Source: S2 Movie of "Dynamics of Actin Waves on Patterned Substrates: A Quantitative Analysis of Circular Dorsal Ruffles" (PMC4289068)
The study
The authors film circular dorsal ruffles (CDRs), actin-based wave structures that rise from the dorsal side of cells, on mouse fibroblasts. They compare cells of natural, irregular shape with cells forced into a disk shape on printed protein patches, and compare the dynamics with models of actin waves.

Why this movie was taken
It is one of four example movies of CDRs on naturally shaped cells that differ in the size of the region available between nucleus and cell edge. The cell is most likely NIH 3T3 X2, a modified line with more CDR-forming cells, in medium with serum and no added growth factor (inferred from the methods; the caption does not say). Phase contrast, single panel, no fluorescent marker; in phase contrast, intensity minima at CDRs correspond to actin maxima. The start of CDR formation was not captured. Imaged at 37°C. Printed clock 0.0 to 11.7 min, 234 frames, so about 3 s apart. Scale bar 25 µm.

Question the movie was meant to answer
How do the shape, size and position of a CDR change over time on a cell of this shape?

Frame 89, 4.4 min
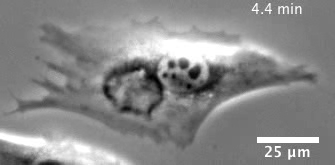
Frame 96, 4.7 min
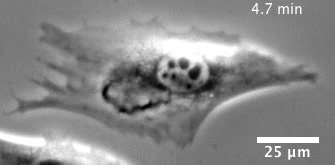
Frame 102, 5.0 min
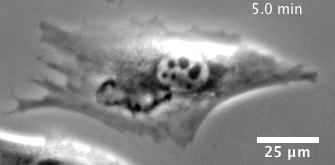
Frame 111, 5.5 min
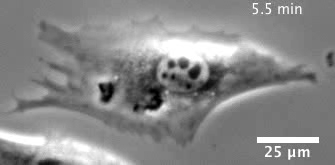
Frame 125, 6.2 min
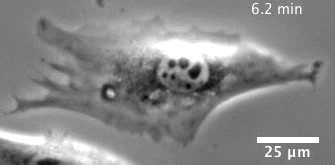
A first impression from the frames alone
An open, C-shaped wall fragment with straight sides and sharp corners closes on its own, without a continuous ring. Seen: by 5.0 min the margin-side wall has faded, so the ruffle looks open there. At 5.3 min the branched-end piece is a bracket with nearly right-angled corners, its open side facing the cell body. By 5.5 min it is a compact dark clump, and a pale centre later opens in it. Inference: if the gap is real, a contracting loop cannot be what closed it. Curling free ends, wall segments advancing toward each other, or membrane tension between anchored corners would be needed. Straight sides and sharp corners suggest segments under tension or moving as flat fronts, not a smoothly curved, shrinking wave. A low, faint wall across the gap is the main alternative.

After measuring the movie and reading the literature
Open ruffle fragment seals into ring, then vesicle
When a ring-shaped actin ruffle on one fibroblast broke in two, one piece looked like an open bracket for a few frames, then a dark wall appeared across its open side and made it a closed ring, which shrank and ended as a bright body that is probably a swallowed fluid vesicle.

The test that would settle the cause, a membrane or actin marker with height resolution, cannot be run on this phase-contrast movie. What follows is what the pixels show for one fragment, with one measured repeat.

The ruffle on this fibroblast splits at about 5.3 min. The piece toward the branched end does look like a bracket open to the cell body. In frames 105-107 the strongest dark link between its free ends is no better than random paths in granular cytoplasm, while its own walls are strong. The gap in contrast is real, about 5 µm wide at 107. The margin side is straight to within half a pixel; the corners look sharp, but I did not measure angles.

'Closes without a continuous ring' does not hold. At 108 the outline is a closed triangle, the link is well outside the null, and it strengthens to 111. The piece is a closed loop before it is a clump. In mid-gap rows there is no dip at 106, a weak one at 107 (88 against 104), and a clear one at 108 (69 against 111). The bridge forms within about two frames while the ends are still 11 px apart. They do approach, from 13 to 9.5 px, so arm motion contributes. The margin wall fades to a wide pale band by 5.0 min and then sharpens by 108, so a wall that looks gone may still be there. A low wall rising and a new wall are about equally likely.

The pale centre is not clearly a new opening: it is seen before the clump, shrinks to pixel size, and regrows into a bright body, probably a macropinosome (inferred).

Of 7 fragments in three movies, 2 were measured to gain a wall and close, here and in S9, both chosen because they visibly closed. Two more in S4 do so by eye. Three do not show it: the nucleus-side piece here is unresolved, and two S9 pieces decay or fade. In S9 the last frame tested is weak (p=0.05), and the ends also approach. Two actin arcs in S6 stay open for 12 min, so closure is not a rule. Straight sides occur in a ring in S3 that looks unbroken, so they are no sign of tension.

The source paper reports separation into arcs that go on propagating; I found no account of how they re-close. The nearest later paper has ruffles contract as fronts and collapse into macropinosomes; macrophage work shows enclosure by colliding or curling ruffles. What is left is a small new case of a known process.

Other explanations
1) Arms swing or ends curl until the tips meet. For: hooked upper tip; lower arm tilts and shortens; end distance falls 13 to 9.5 px, and 47 to 23 px in S9. Against: a dark bridge fills the remaining gap at 108 with ends still 11 px apart. Probability 0.25 as main cause; it contributes anyway.
2) Membrane tension between anchored corners. For: straight side, 0.4 px. Against: straight sides and corners occur in S3 in a ring that looks unbroken, and the paper says ruffles mimic cell shape. No force test is possible; corner angles and recoil not measured. Probability 0.05 as cause of closure.
3) Imaging artefact (keyframe, focus, halo). Against: 107->108 is not a keyframe jump; neighbours stay sharp. Probability under 0.05.
4) Shrinks without ever sealing. Against: closed outline at 108-109. Probability under 0.05 for this fragment; not excluded for the nucleus-side piece.

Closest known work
Nearest: PMC5481797 (opened, keyword passages; same group, NIH 3T3 X2): CDRs are actin fronts that contract without needing contractility and collapse into one or more macropinosomes. Same: closure and vesicle end. Left as new: resealing of a split-off open fragment, not in the passages read.
PMC8355319 (opened, passages; macrophages, lattice light sheet): most macropinosomes form by collision of ruffles, some by curling. Same: enclosure need not start from a continuous ring; limited views can make a macropinosome look open or closed wrongly. Differs: not a split CDR.
PMC4179697 (opened, passages; review): some sheet-like ruffles turn into circular ruffles and close. Differs: not a fragment of a ring.
PMC7614961, PMC7616836 (not opened; search abstracts): cup closure in Dictyostelium.
PMC4289068 (source, opened): division into arcs.

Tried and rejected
First crops cut off the fragment's top and were redone (then 4-6). A Hessian run failed, redone in a check. Flood-fill as proof of a wall at 103-107 rejected. Averaged gap profiles demoted because they include part of the hook tip; single mid-gap rows used instead. Ridge at 103 (p=0.017) treated as texture because 104-107 did not agree. S3, S6, S11 seen only at sampled frames; nucleus-side piece not measured.

